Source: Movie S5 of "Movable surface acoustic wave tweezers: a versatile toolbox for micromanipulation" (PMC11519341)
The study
The authors build SAW tweezers in which the transducer chip is not bonded to the microchannel. Interdigital transducers (comb-shaped Cr/Au electrodes) on lithium niobate sit on an XY stage; a separately sealed PDMS channel is held above by a clamp, with a thin liquid layer coupling sound into it. Moving the chip relative to the channel moves the acoustic field. Particles, bubbles, droplets, cells and organisms are tested.

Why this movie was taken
It is the test on spirulina, a microorganism pumped into the channel. No fluorescent marker is described; recording was by microscope and CCD camera. A title card gives the Chinese words "Sheng Biao Mian Bo" (surface acoustic waves); the same large grey characters are a graphic added over the image. The main text does not state this clip's transducer wavelength (200 µm for the key device), input power, playback speed or scale, and the two frames checked show no clock or scale bar.

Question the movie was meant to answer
How does spirulina in the channel behave when the acoustic field is applied and the transducer is moved?

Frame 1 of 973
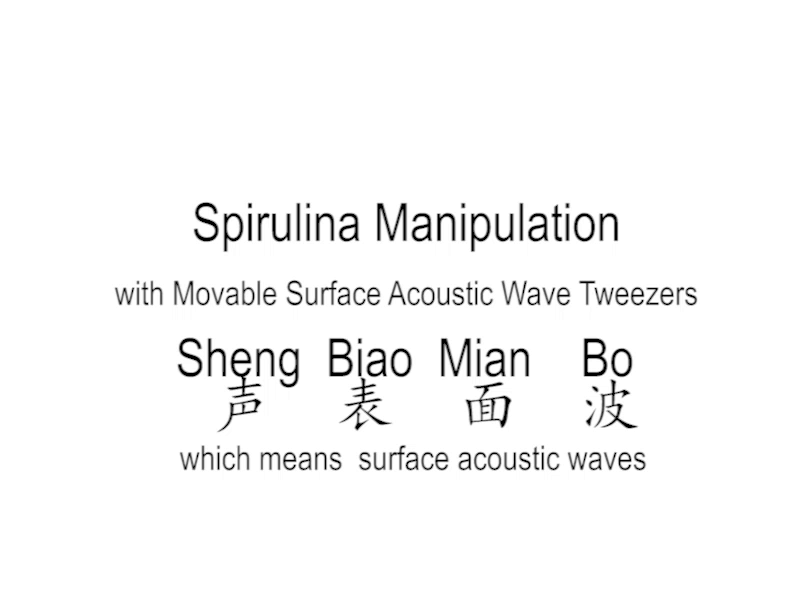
Spirulina, the organism to be tested, is a filamentous cyanobacterium (usually *Arthrospira*, now often *Limnospira*): photosynthetic cells joined end to end in an unbranched trichome, typically coiled into an open helix. In other work, thylakoids carrying chlorophyll and phycobilisomes make these cells absorb light strongly, so an unlabelled filament should stand out by its own pigment. Trichomes have no flagella; they glide slowly and rotate about their long axis, and in many strains gas vesicles adjust buoyancy. Fast, directed travel through the fluid would therefore be hard to credit to the organism itself.

The experiment asks whether sound can hold and carry a filament. Acoustic radiation force depends on how cell density and compressibility differ from the medium; ordinary cytoplasm usually goes to pressure nodes, whereas abundant gas vesicles could weaken or reverse that response. Streaming and channel flow could also drag the filament, so following the moved transducer will be the telling test. A long helix may also turn or bend, because force acts along its whole length.

The state of the spirulina is still unknown: this opening frame is only a title card, with no organism or channel in view, so it gives no baseline for shape, position or motility.

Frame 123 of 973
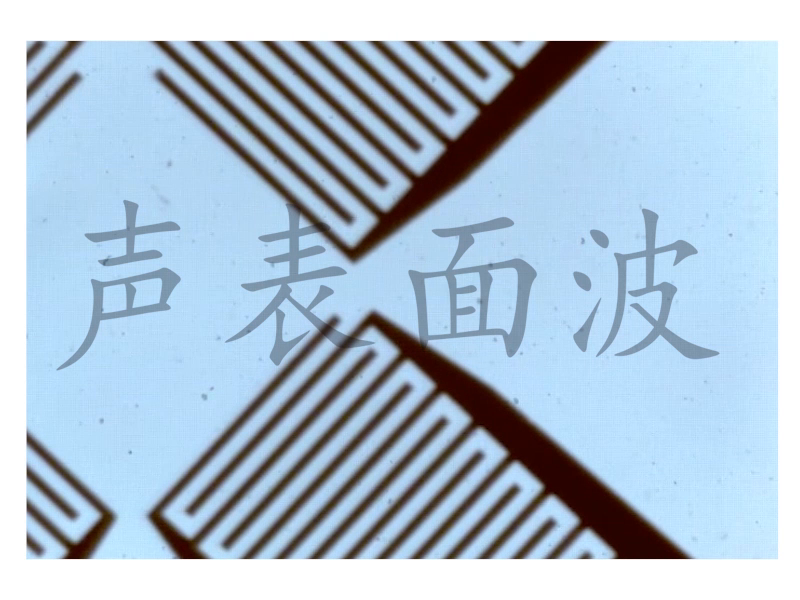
One spirulina, the compact dark body in the open area enclosed by the transducers, is being carried as passive cargo through the first strokes of the first character. It goes right along the top bar, back and above it, down through the upright, out to the left and onto the second bar. Through every reversal it keeps its offset from the electrodes to within a small fraction of the finger spacing, while specks elsewhere shift together by far less.

An acoustic trap fits: crossing sound fields would make a force minimum that moves with the chip and drags the organism through viscous medium. Gliding would not copy the stage's reversals, and uniform flow would carry neighbouring specks too. Dirt fixed to the chip would not turn, whereas this body swings between nearly level and steep against the electrodes. It is therefore held by its position but only loosely by its direction.

Its outline is a fine zigzag, as expected of a short helical trichome seen from the side, little more than half the finger spacing long. Individual cells are not resolved, and the motion cannot reveal whether it sits at a pressure node or antinode.

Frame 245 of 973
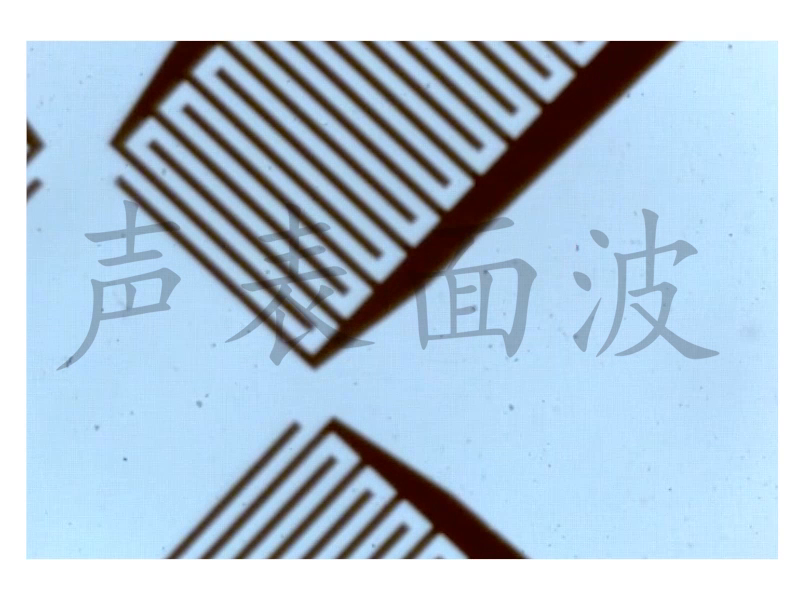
The spirulina is still held in the acoustic trap while the chip draws the rest of the first character. The dark zigzag body goes right along the second bar, jumps back left, runs along the box's top to its right side, returns through the inner strokes and the base, then makes one long descent to the tip of the left-falling tail. It can be followed through the graphic, and its offset from the electrodes changes by no more than about a quarter of the finger spacing.

The quickest steps are the sideways jumps between strokes rather than the final descent, which is comparatively gradual. The organism is found at its trap site after each jump, so it was retained or promptly recaptured despite the higher viscous drag that fast travel would bring. Irregular playback prevents a force estimate.

The body still turns against the electrodes, once lying almost level, but less widely on most frames than before. Sound probably exerts a weak aligning torque on the long axis. Specks throughout the channel shift together slightly and far less than the chip, so flow is not the carrier. Viability cannot be read.

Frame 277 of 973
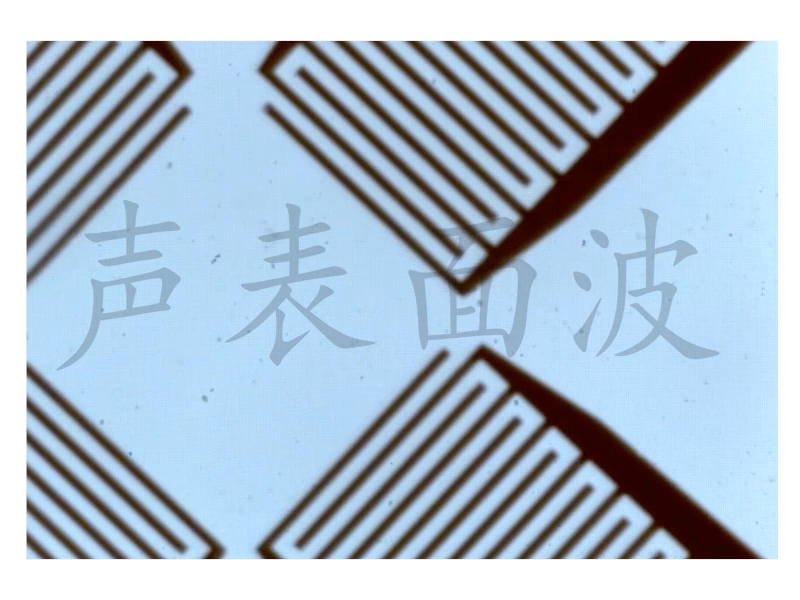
The spirulina slips out of its first trap site and is caught again at a neighbouring one. It lies at the tip of the first character's tail when the chip makes an abrupt jump up and right, about six electrode finger spacings; the body covers only about a third of that distance and drops far behind. The blurred mark on the chip goes with the electrodes, so the body is not chip dirt.

While displaced from its old site the body turns steadily, from steep through vertical to the opposite tilt and then level, about half a turn by the time it is oblique again. It still drifts roughly with the chip at first, so it may be weakly held or dragged by streaming, but its direction is no longer fixed. The chip then drops back, passes within reach and rises again. Now the organism follows it up and right, ending between the first and second characters.

Its new site lies about 1.2 to 1.5 finger spacings nearer the upper electrodes. Trap sites one finger spacing apart along each of two crossed sound beams would give about 1.4 in that direction, so a hop to the next site is likely. The body keeps its length and zigzag form and can be followed throughout, so this is the same organism. A cut at the jumps would hide only how fast it slipped.

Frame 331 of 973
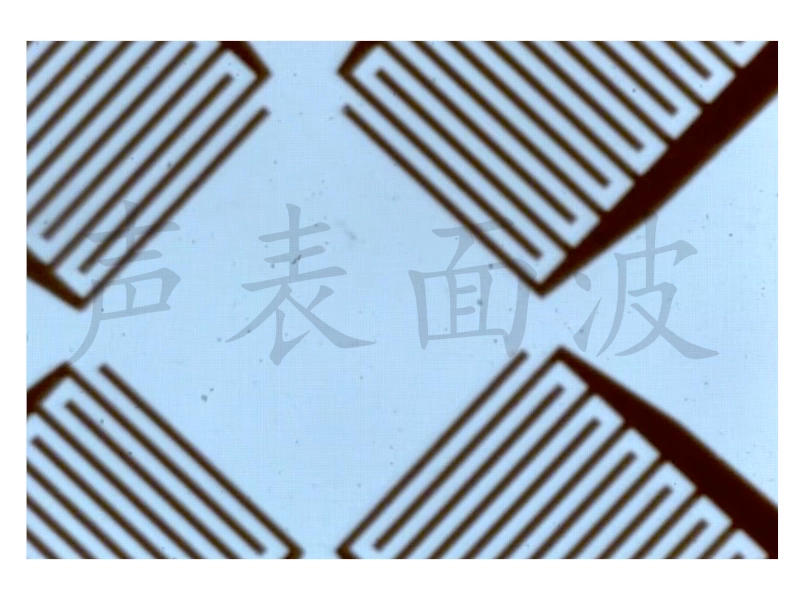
The spirulina is carried again, now through the opening strokes of the second character. Held at its new trap site, it is moved right to the left end of the top bar, along that bar to its right end, then quickly back left and down to the second bar, where it starts right again. It can be followed without a gap, so the organism that wrote the first character is writing the second.

Its offset from the electrodes stays within about a quarter of the finger spacing over this whole path, with no sign of another slip. The chip's largest single step here is much smaller than the one that outran the organism earlier, which suggests the trap holds when the stage is moved in moderate steps.

The long axis now stays mostly parallel to the fingers of one diagonal transducer pair, with less wandering than during the first character. In other SAW work, radiation torque aligns elongated particles relative to the wave (PMC10784511), so an aligning torque is a likely cause. Free specks end where they began, leaving no net flow to explain the transport.

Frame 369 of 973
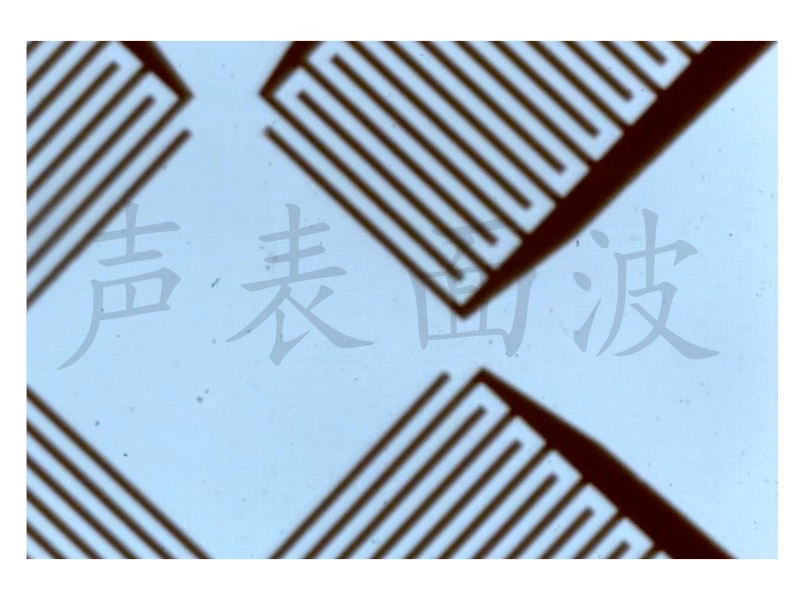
The spirulina remains locked in the trap while the chip draws the middle strokes of the second character. The body moves right along the second bar, goes up and left to the top of the upright, descends it, then travels left in one quick run to just beyond the start of the third bar. Its offset from the electrodes barely changes, even through the sharp reversals and the fast leftward step, so it was retained or promptly recaptured against viscous drag.

Specks across the whole channel shift together to the left by a small fraction of that last run, as if the channel were tugged along as one piece. Bulk flow is therefore not the carrier. The body tilts more steeply as it is lifted to the top of the upright and relaxes to its usual oblique direction on the way down, which suggests that drag briefly turns the filament and acoustic torque turns it back.

Clear of the graphic, the body is short, oblique and zigzag in outline, fitting a short coiled trichome. Bending is not evident, and viability remains unreadable.

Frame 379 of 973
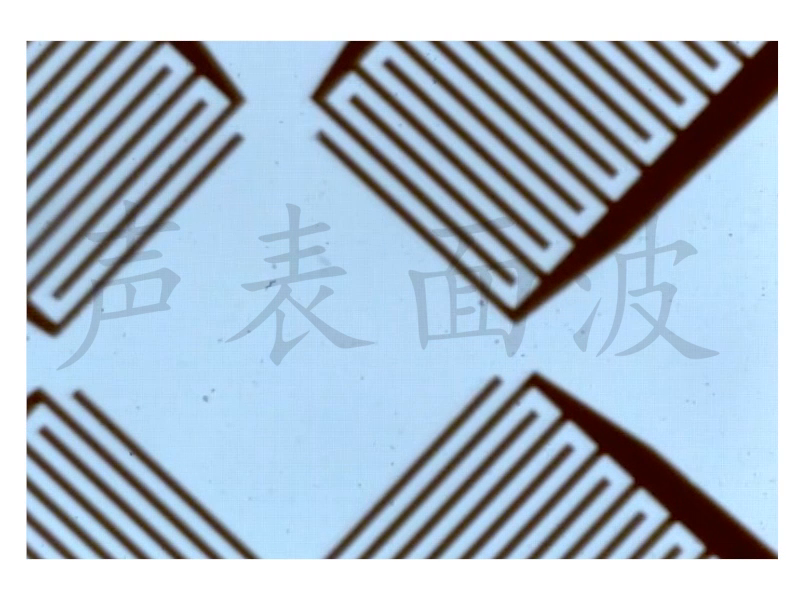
The spirulina is still held as acoustic cargo and is now carried right along the third bar of the second character. The small dark zigzag body travels from just left of the bar to the upright with no reversal, keeping nearly the same offset from the electrodes. It shows no clear lag during the larger steps at the start and end, so the trap keeps it in place against viscous drag.

Free specks shift the same way by about a tenth as much, and by the same amount near the cargo and far to its right. A uniform shift suits the channel being pulled slightly by the moving chip through the coupling liquid, or a small camera movement. It does not suit streaming around the sound field, which should be strongest close to the trap.

The body's long axis stays close to the direction of one pair's electrode fingers, with only small fluctuations. The aligned state therefore persists during steady sideways travel.

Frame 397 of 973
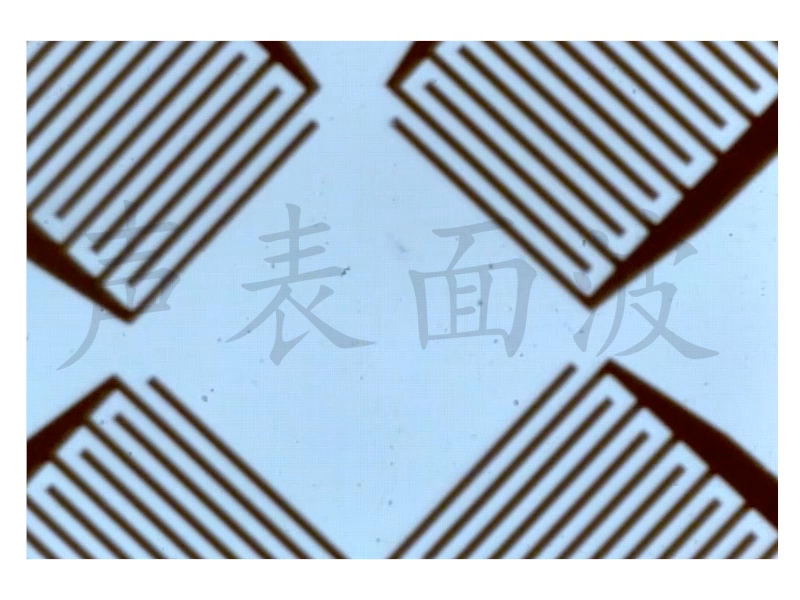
The spirulina remains trapped while the chip carries it along the right half of the second character's third bar. The small dark body goes from the upright to the bar's right tip, rising slightly as the stroke does. The chip advances gradually and then makes a step several times larger, yet the body finishes at almost its starting offset from the electrodes. The acoustic restoring force kept up with the higher viscous drag, or pulled it back quickly after any brief lag.

Free specks across the field barely move despite the long chip displacement, which makes bulk flow or streaming a poor carrier. Their earlier shift has simply been kept while the chip continues in the same direction, as expected of a channel tugged to a limit rather than of fluid that keeps flowing.

The filament stays oblique, nearly parallel to the electrode fingers, and its zigzag outline shows no visible bending. Its hold in both position and direction is thus steady over this stroke.

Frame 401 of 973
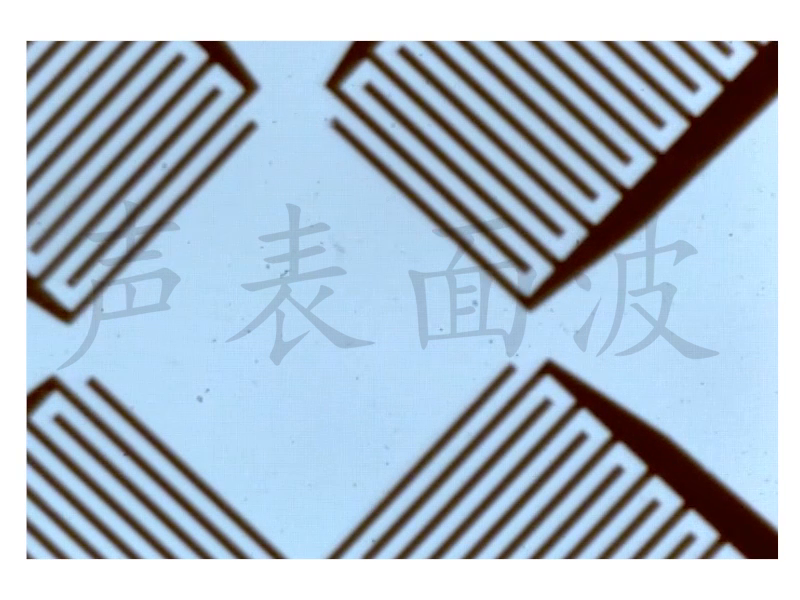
The spirulina is still in the acoustic trap, now brought back to the second character's upright, where its left-falling stroke begins. The small dark body barely moves at first. It then reappears left along the third bar after one abrupt chip jump, with almost the same offset from the electrodes.

Specks near the cargo and far from it all shift left together by only about a fifteenth as much. A uniform shift that follows the chip's reversal fits the channel being tugged the other way, not fluid carrying the cargo. Known gliding is a slow movement on solid surfaces (PMC5945045), so it cannot explain the jump unless much time was skipped.

The jump may be a cut or speeded playback. The fixed offset therefore shows retention or prompt recapture, not how strongly the trap pulls. The filament comes out of the jump at the same oblique angle, so its alignment was kept or restored as well.

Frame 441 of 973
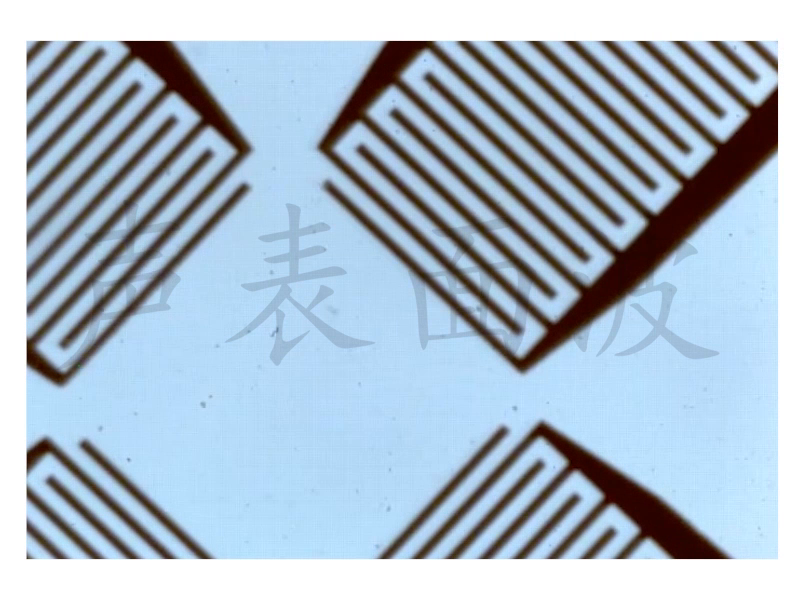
The spirulina is held as cargo and taken down the second character's left-falling stroke, back right to the upright, and partly down the lower upright. The body can be followed along this route: down and left to the stroke's tip, right and up in a quick return, then down again. It ends on the lower upright at nearly its old offset from the electrodes, so a trap that moves with the chip best explains its transport.

A speck uncovered at the tip of a lower electrode stays almost still while the transducer slides past, showing that free material near the electrodes is not simply swept along. Other specks shift together slightly right and down as the chip makes its last moves right and down, which again suits a channel tugged along a little. It is far too small to account for the carriage.

The body stays close to the direction of the electrode fingers through the reversal. Its outline remains that of a short zigzag filament.

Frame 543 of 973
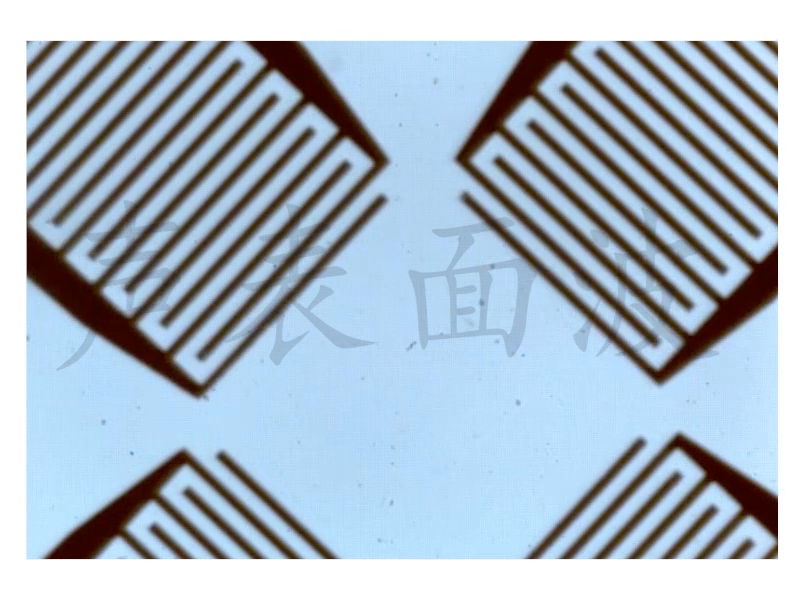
The spirulina stays trapped while the chip finishes the second character and carries it to the lower left edge of the third. The small dark body goes to the foot of the upright and up along the rising hook. It is lifted to the right end of the short left-falling stroke, brought back along that stroke, and returned left to the root of the last one. It then travels down the right-falling tail and across the gap. It finishes close to its starting offset from the electrodes, so unlike the first transfer between characters this one shows no slip to another trap site.

The force minimum moves with the chip and pulls the organism through nearly still medium. Free specks shift together only slightly although the chip's net travel is long, and specks uncovered by the upper transducer stay behind. Neither bulk flow nor self-propulsion fits.

The filament tilts more steeply for a moment during some of the upward or quick moves, then settles back along the electrode fingers. That recovery suggests a restoring torque as well as a restoring force. Its zigzag outline is clear in the gap, fitting a short helical trichome.

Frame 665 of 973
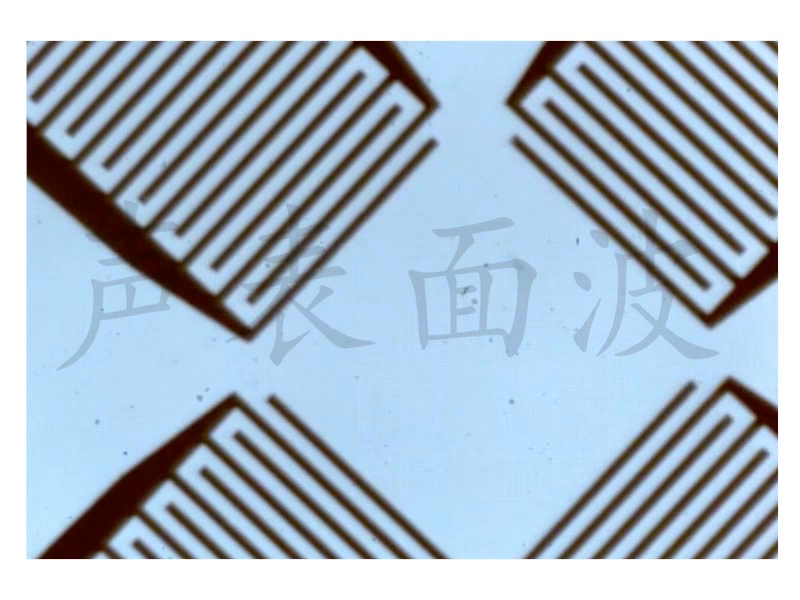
The spirulina remains in the moving trap and is carried through the top bar, the central stroke and the outer box of the third character. A long upward jump takes it to the left end of the top bar, which it follows right. It comes back and down the short central stroke to the box's upper left corner, descends the left side and is lifted again. It then runs along the box top, down the right side to its foot, and finally back up and left inside the box. Its offset from the electrodes is kept throughout.

After the long upward jump the filament is tilted more steeply than usual, and within a few frames it returns toward the electrode fingers. Drag during fast travel may rotate it, with acoustic torque restoring it.

Free specks across the field shift slightly left together, in keeping with the chip's last moves, while specks beside the cargo stay behind. Radiation force generally rises with particle volume and drag with radius, so smaller bodies may be held too weakly; others could be stuck or outside the channel.

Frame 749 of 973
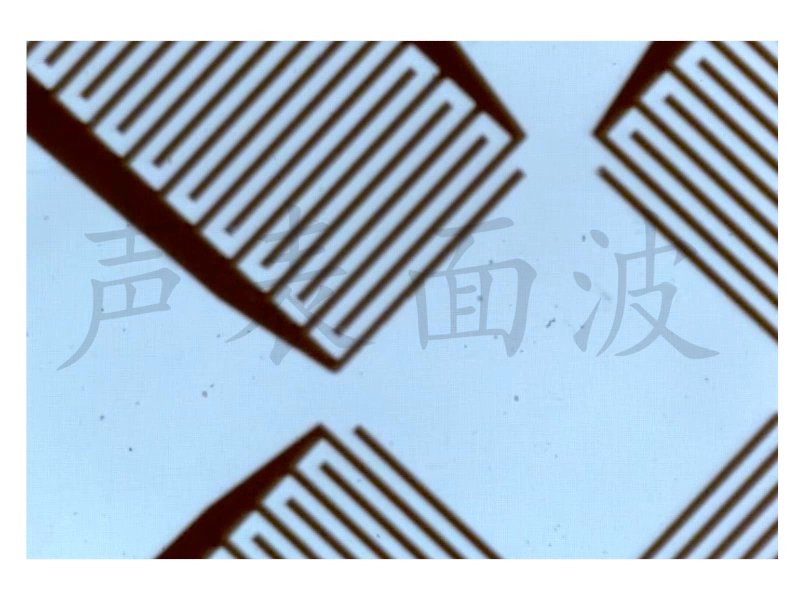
The spirulina stays in the moving trap while the chip draws the inner strokes and base of the third character and starts the transfer to the fourth. The body is carried down the inner left upright, lifted and taken down the inner right upright, then brought to the two short inner bars. It returns to the lower left corner, runs right along the base and emerges in the gap before the fourth character at nearly its old offset from the electrodes.

Specks in the box stay behind. The cargo passes over one of them and briefly seems joined to it, then leaves without it, so contact in projection did not make a lasting clump or show that the speck could be trapped. Free specks elsewhere swing together by a few percent of the chip's travel, in the direction of its latest move. That suits a slightly tugged channel; steady flow would accumulate.

Clear of the graphic, the body lies at its usual angle along the electrode fingers. Its alignment has therefore survived many reversals, and nothing indicates that it broke or grew on the way.

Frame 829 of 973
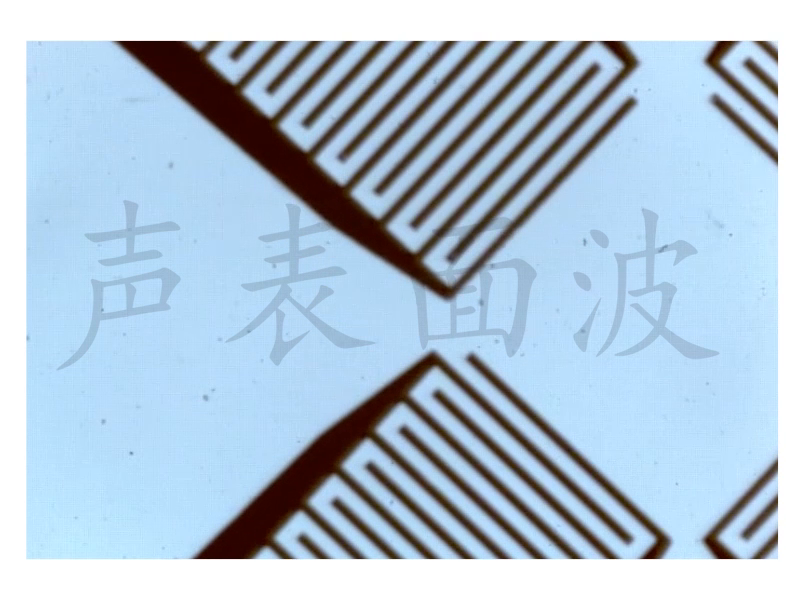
The spirulina stays in the moving trap as it is taken through the left part of the fourth character and onto the top bar of its right part. It is lifted to the first dot and lingers there, goes down and left to the second, further down to the foot of the rising stroke and up that stroke. A quick lift brings it to the top bar, along which it moves right. It can be followed the whole way at nearly the same offset from the electrodes.

Free specks across the field end slightly lower than before although the chip ends well above its start. Their shift follows the direction of the chip's most recent move rather than its net travel: they had been pulled up when the chip was rising into this character and are released as it moves along the bar. A channel tugged elastically by the chip explains this, whereas drag by flow would not.

The filament tilts steeply during the quick lifts and returns to the electrode fingers between them. Viability cannot be read.

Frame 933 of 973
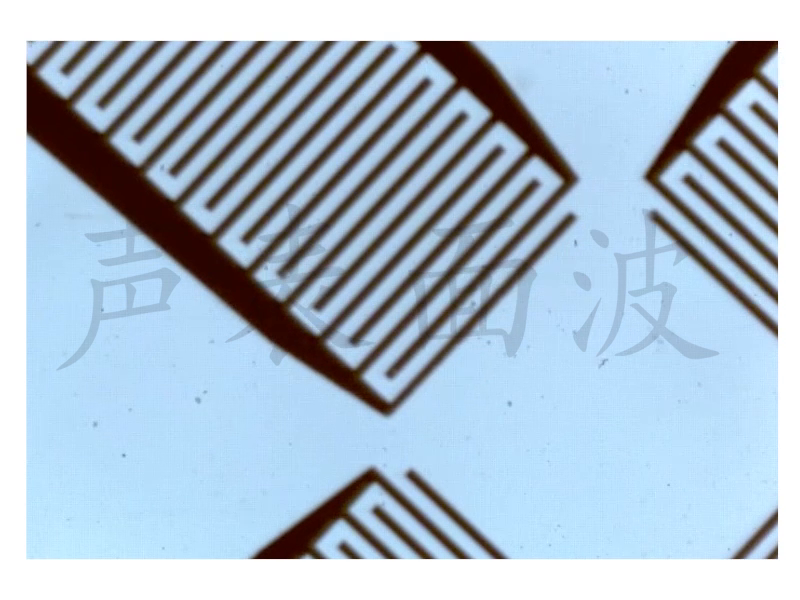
The spirulina stays in the moving trap through most of what remains of the fourth character, and it now sits just beyond the lower tip of the inner left-falling stroke. It is first taken to the right end of the top bar, then back left and down the outer left-falling stroke. A fast lift brings it to the top of the upright, which it descends before being carried left, right along the inner bar, and finally down and left. The dark body stays near the same offset from the electrodes all along.

The lift to the top of the upright again tilts the filament more steeply, and it settles back to the direction of the electrode fingers during the descent. Position and direction are thus both restored after fast moves, as expected of a trap that exerts force and torque on an elongated body.

Free specks sway with several of the chip's reversals, by far less than the chip travels, and end shifted left after the chip's last leftward run. Slight tugging of the channel explains this but cannot carry the cargo. The outline remains a short zigzag, consistent with a coiled trichome; viability is still an open question.

